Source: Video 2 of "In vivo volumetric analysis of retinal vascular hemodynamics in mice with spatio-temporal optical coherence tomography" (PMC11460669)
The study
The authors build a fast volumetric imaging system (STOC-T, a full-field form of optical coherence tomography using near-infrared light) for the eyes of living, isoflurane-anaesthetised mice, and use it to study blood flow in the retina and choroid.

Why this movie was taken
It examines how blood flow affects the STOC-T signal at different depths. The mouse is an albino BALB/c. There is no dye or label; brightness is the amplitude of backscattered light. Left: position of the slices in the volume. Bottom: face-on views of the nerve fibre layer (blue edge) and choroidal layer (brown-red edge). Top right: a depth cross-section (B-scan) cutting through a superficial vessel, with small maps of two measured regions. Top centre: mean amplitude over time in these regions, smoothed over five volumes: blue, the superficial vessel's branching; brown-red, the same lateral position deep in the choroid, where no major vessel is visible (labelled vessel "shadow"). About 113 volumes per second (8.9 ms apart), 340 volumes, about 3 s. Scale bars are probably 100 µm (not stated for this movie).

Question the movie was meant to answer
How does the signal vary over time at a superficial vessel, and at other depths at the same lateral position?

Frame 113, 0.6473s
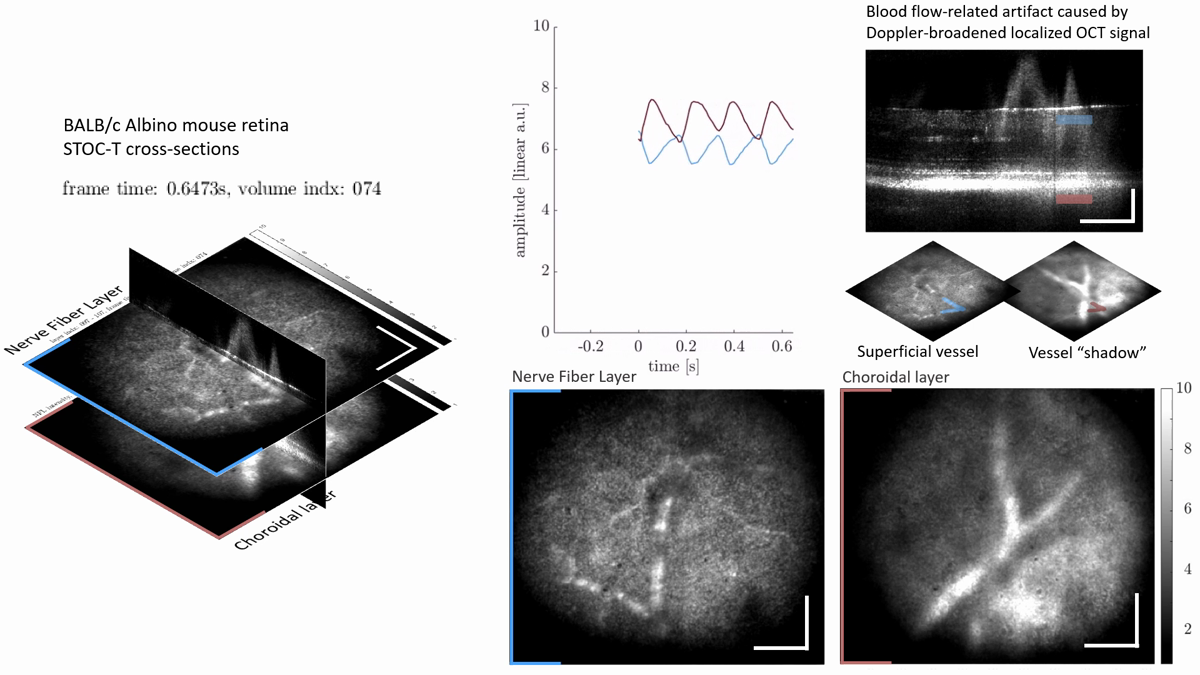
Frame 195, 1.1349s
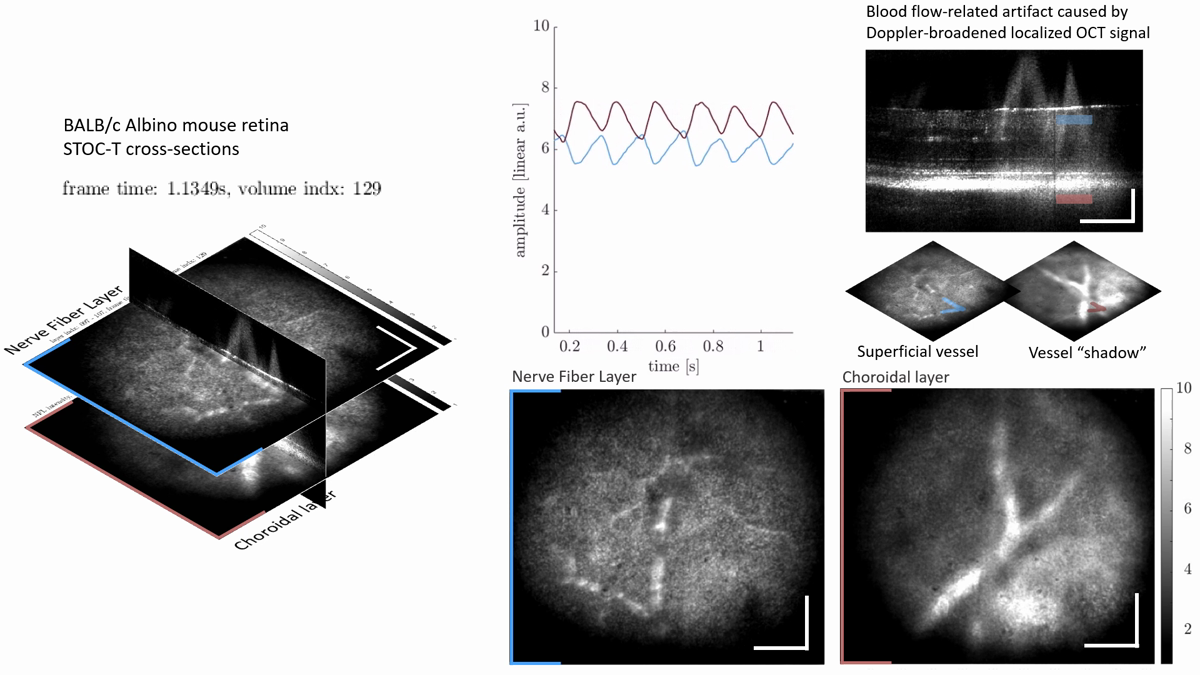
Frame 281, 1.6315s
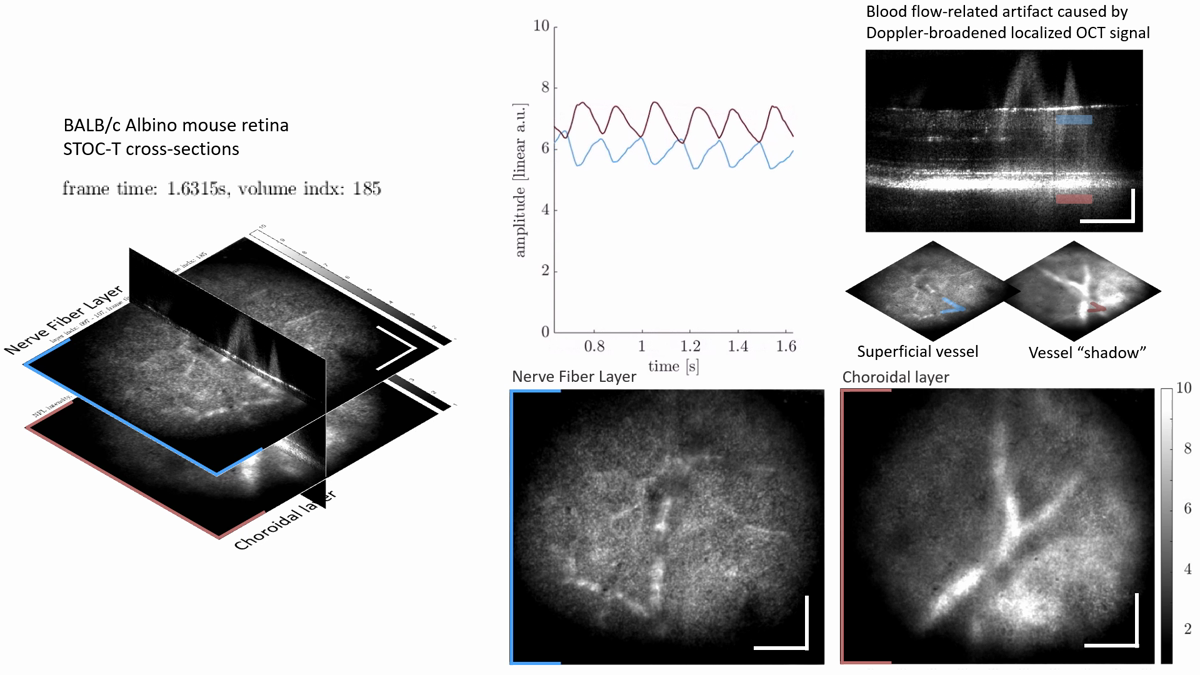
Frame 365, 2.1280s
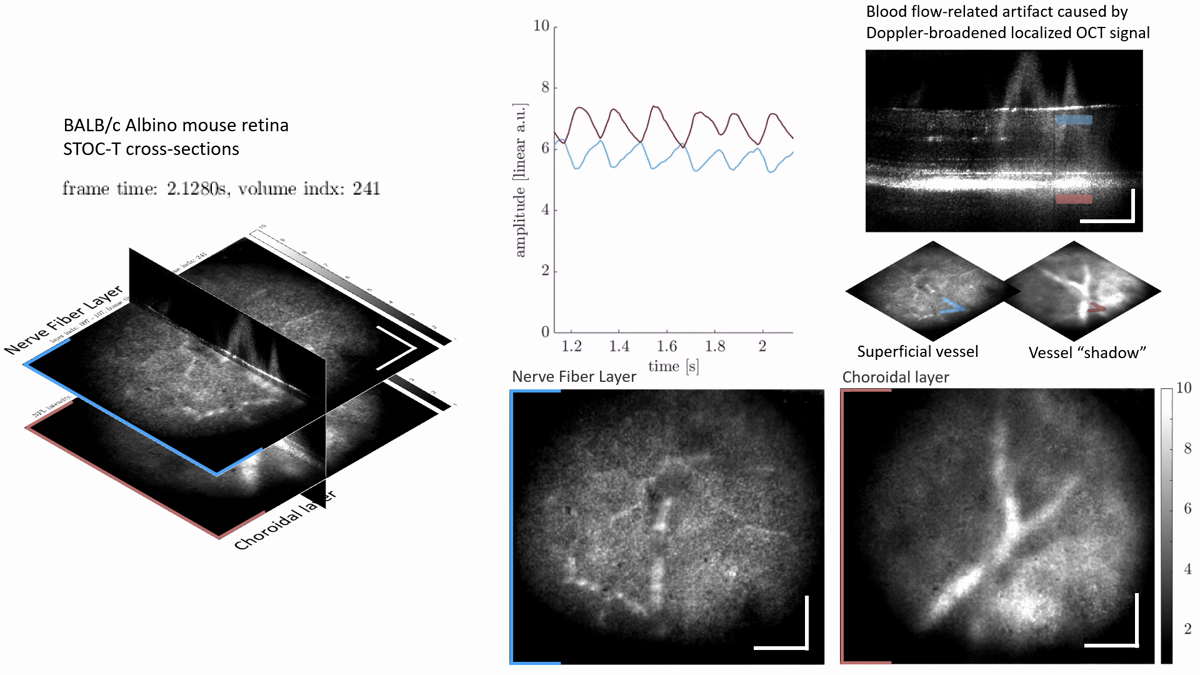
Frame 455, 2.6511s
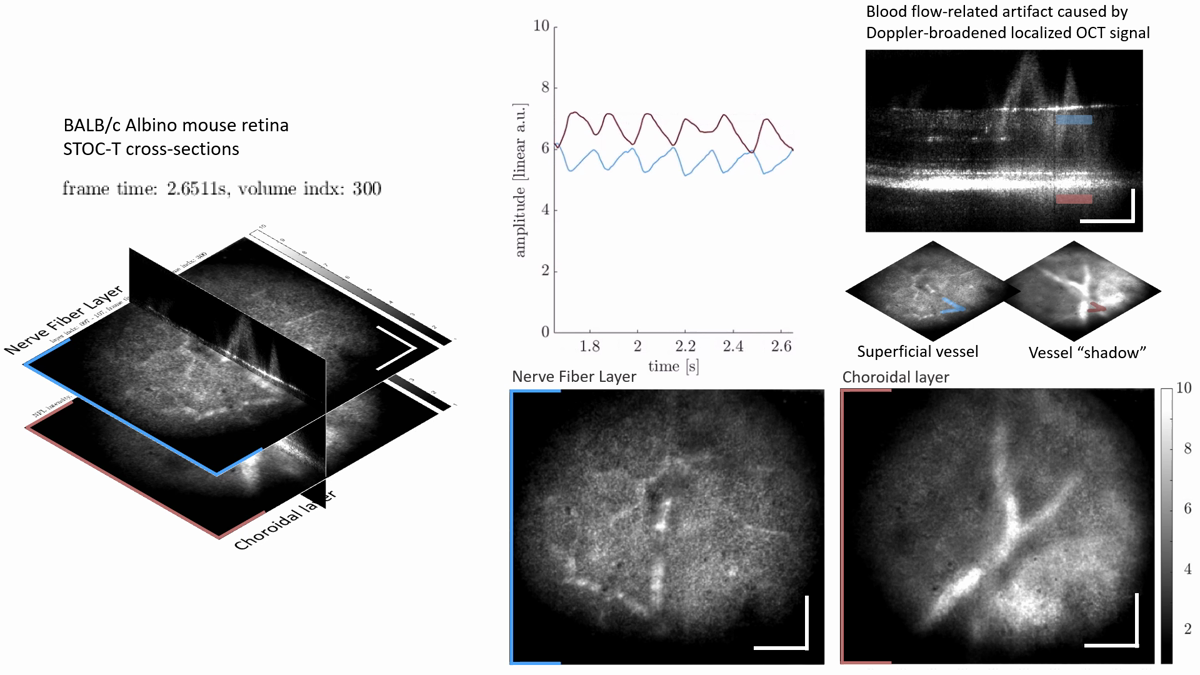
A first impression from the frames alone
The beat gap containing the breathing-like twitch is the shortest of its group, as in respiratory sinus arrhythmia, with about three beats per twitch. The notes report a rhythm shared by beats and twitches but not where the twitch falls. The twitches near 0.77, 1.28, 1.80 and 2.31 s lie inside the peak pairs 0.75-0.89, 1.23-1.38, 1.74-1.88 and 2.20-2.36 s, each the shortest of its three gaps. The preceding gap is the longest in the three clear rounds. The twitches near 0.28 and 2.83 s also fall in gaps of about 0.16 s, but there the differences are too small to count. Seventeen gaps from 0.06 to 2.87 s average about 0.165 s, so 0.51 s holds about 3.1 beats, which explains the slow slip. If the twitch marks inspiration, the heart speeds up during it. Isoflurane is often thought to blunt vagal control, so a mechanical effect of the chest on the heart is also possible. With one volume per 8.9 ms and five-volume smoothing, the differences are only a few volumes, and the movement could distort local timing.

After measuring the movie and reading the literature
Mouse pulse timing shifts with each breath-like twitch
In a 3-second recording of one anaesthetised mouse's retina, the time between pulses was about 5% shorter around each of six breath-like twitches and longest just before it, as if the heart briefly sped up, although no heart or breathing trace was recorded to prove that.

What is missing comes first: there is no ECG, no breathing trace and no unsmoothed raw volume, so the cause cannot be tested here. One available test, timing beats by their troughs, came out mostly against the claim.

The first reader claimed that the pulse gap containing each tissue twitch is the shortest of its group of three. I rebuilt the 340 volumes and measured twitches and beats separately. Registration shows six brief shifts of retina and choroid, 0.49-0.52 s apart and 70-100 ms wide. About 118 per minute fits breathing under isoflurane, but that is inferred. The pulse runs at about 364 per minute, roughly three beats per twitch.

Timed at mid-rise, the twitch gap is shorter than the gap before it in 5 of 5 comparisons and than the gap after it in 5 of 5, in both plotted traces, though some differences are only 1-3 ms. Means are 172-177 ms before, 155-156 during and 162-166 after. Permutation controls give p of 0.01 or less for mid-rise times and up to 0.048 for one slope measure. Peaks agree in 4 or 5 of 5 rounds; troughs agree in only 0-1 of 4, except in the blue trace.

Does the twitch merely bend the curves? Partly. Added breathing waves explain much of the misfit in the red and choroid signals and shrink the apparent timing effect there. But with six such waves allowed, a timing modulation of 5-7 ms still removes 19-29% of the remaining misfit in all four signals, and blocks where a beat brightens or darkens the image mostly share the pattern, except four nerve-fibre blocks. A recording that appears to be the authors' breath-free stretch has steadier mid-rise gaps, though over only 8-9 gaps and not in its motion signal.

The best explanation is a breath-locked change in pulse timing, most simply a heart-period change of about 5%, which is respiratory sinus arrhythmia in the descriptive sense. A change in ejection or transit delay would need only about 5 ms and remains open, as does vagal versus mechanical origin: in a rat preparation the vagal effect lagged about half a second, as long as a whole cycle here.

In the text and figures I read, the source paper does not relate beat timing to breathing. The phenomenon itself is well known, and mouse retinal OCT papers already mention respiratory motion and rate. What is left as new is small: reading both rhythms from the same retinal images, over six cycles in one mouse.

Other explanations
1. Motion or brightness artefact bending the curves: about 15-20% as the whole cause; likely a contributor. For: trough times disagree; additive breathing terms explain much of the red and choroid residual; whole-field choroid peak gaps are exaggerated (186/142/168 ms). Against: same gap pattern in blocks of opposite pulse sign; residual gain and similar amplitude after additive terms.
2. Regular heart with breath-linked ejection or transit delay: about 20%. For: only about 5 ms of arrival shift is needed. Against: large for a mouse (general knowledge, not measured). Only ECG decides.
3. Breath-linked flow wave added to a regular pulse: 5-10%. It can have the same sign as the pulse everywhere, so the opposite-sign test does not exclude it; the model comparison argues against it as the whole cause.
4. Twitch not a breath (eye movement, cardiac motion): below 10%. Regular, not exactly three beats per cycle; no respiration trace.
5. Vagal versus mechanical: cannot tell. In a perfused rat preparation peak vagal activity led minimum heart rate by 527 ms, as long as the whole cycle here.
6. Chance: uncorrected permutation p from below 0.0002 to 0.048; unlikely, but only six cycles.

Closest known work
PMC5157093 (opened at keyword passages), nearest for the biology: respiratory sinus arrhythmia of 8.9 beats/min with vagal recordings in an unanaesthetised perfused rat heart-brainstem preparation. Same: heart rate varies with breathing phase. Differs: rat, perfused, nerve and phrenic records; here an isoflurane mouse, optical pulse timing only.
PMC8884196 (opened at passages), nearest for the method: pulsatile mouse retina OCT under isoflurane, with respiratory motion and a low-frequency component near the breathing rate; no beat intervals by breathing phase in what I read.
PMC13104790 (opened at passages): mouse retinal OCT under three anaesthetics, heart rate from OCT, reference to earlier OCT respiratory rate; no beat-by-beat coupling in what I read.
PMC10911610 (opened at passages): piezo heart and breathing rates in anaesthetised mice.
PMC8105391, PMC9019529 (search results only).
Left as new: only reading beat gaps against a breath-like twitch from the same retinal OCT images, in one mouse.

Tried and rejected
Deduplication first gave 344 changes, not 340; four were keyframe re-encodings. A library registration call failed and was replaced by bandpassed cross-correlation checked on known shifts. The first trace extraction broke where curves cross; redone. Trough times were measured and mostly contradict the claim; I rely on half-rise times but report both. Blocks on the bright-going nerve fibre side (n=4) did not support the full pattern. In SD003, the lateral-motion signal gave a 13.4 ms fitted 1.6-2.4 Hz modulation, as large as in this movie (8.4-12.2 ms), while pulse and displacement signals gave 1.9-4.0 ms by half-rise and up to 5.3 ms by peaks; motion timing is thus a poor beat marker. Using phase to argue for a vagal or mechanical cause was rejected. Raw volumes were not available for motion correction.

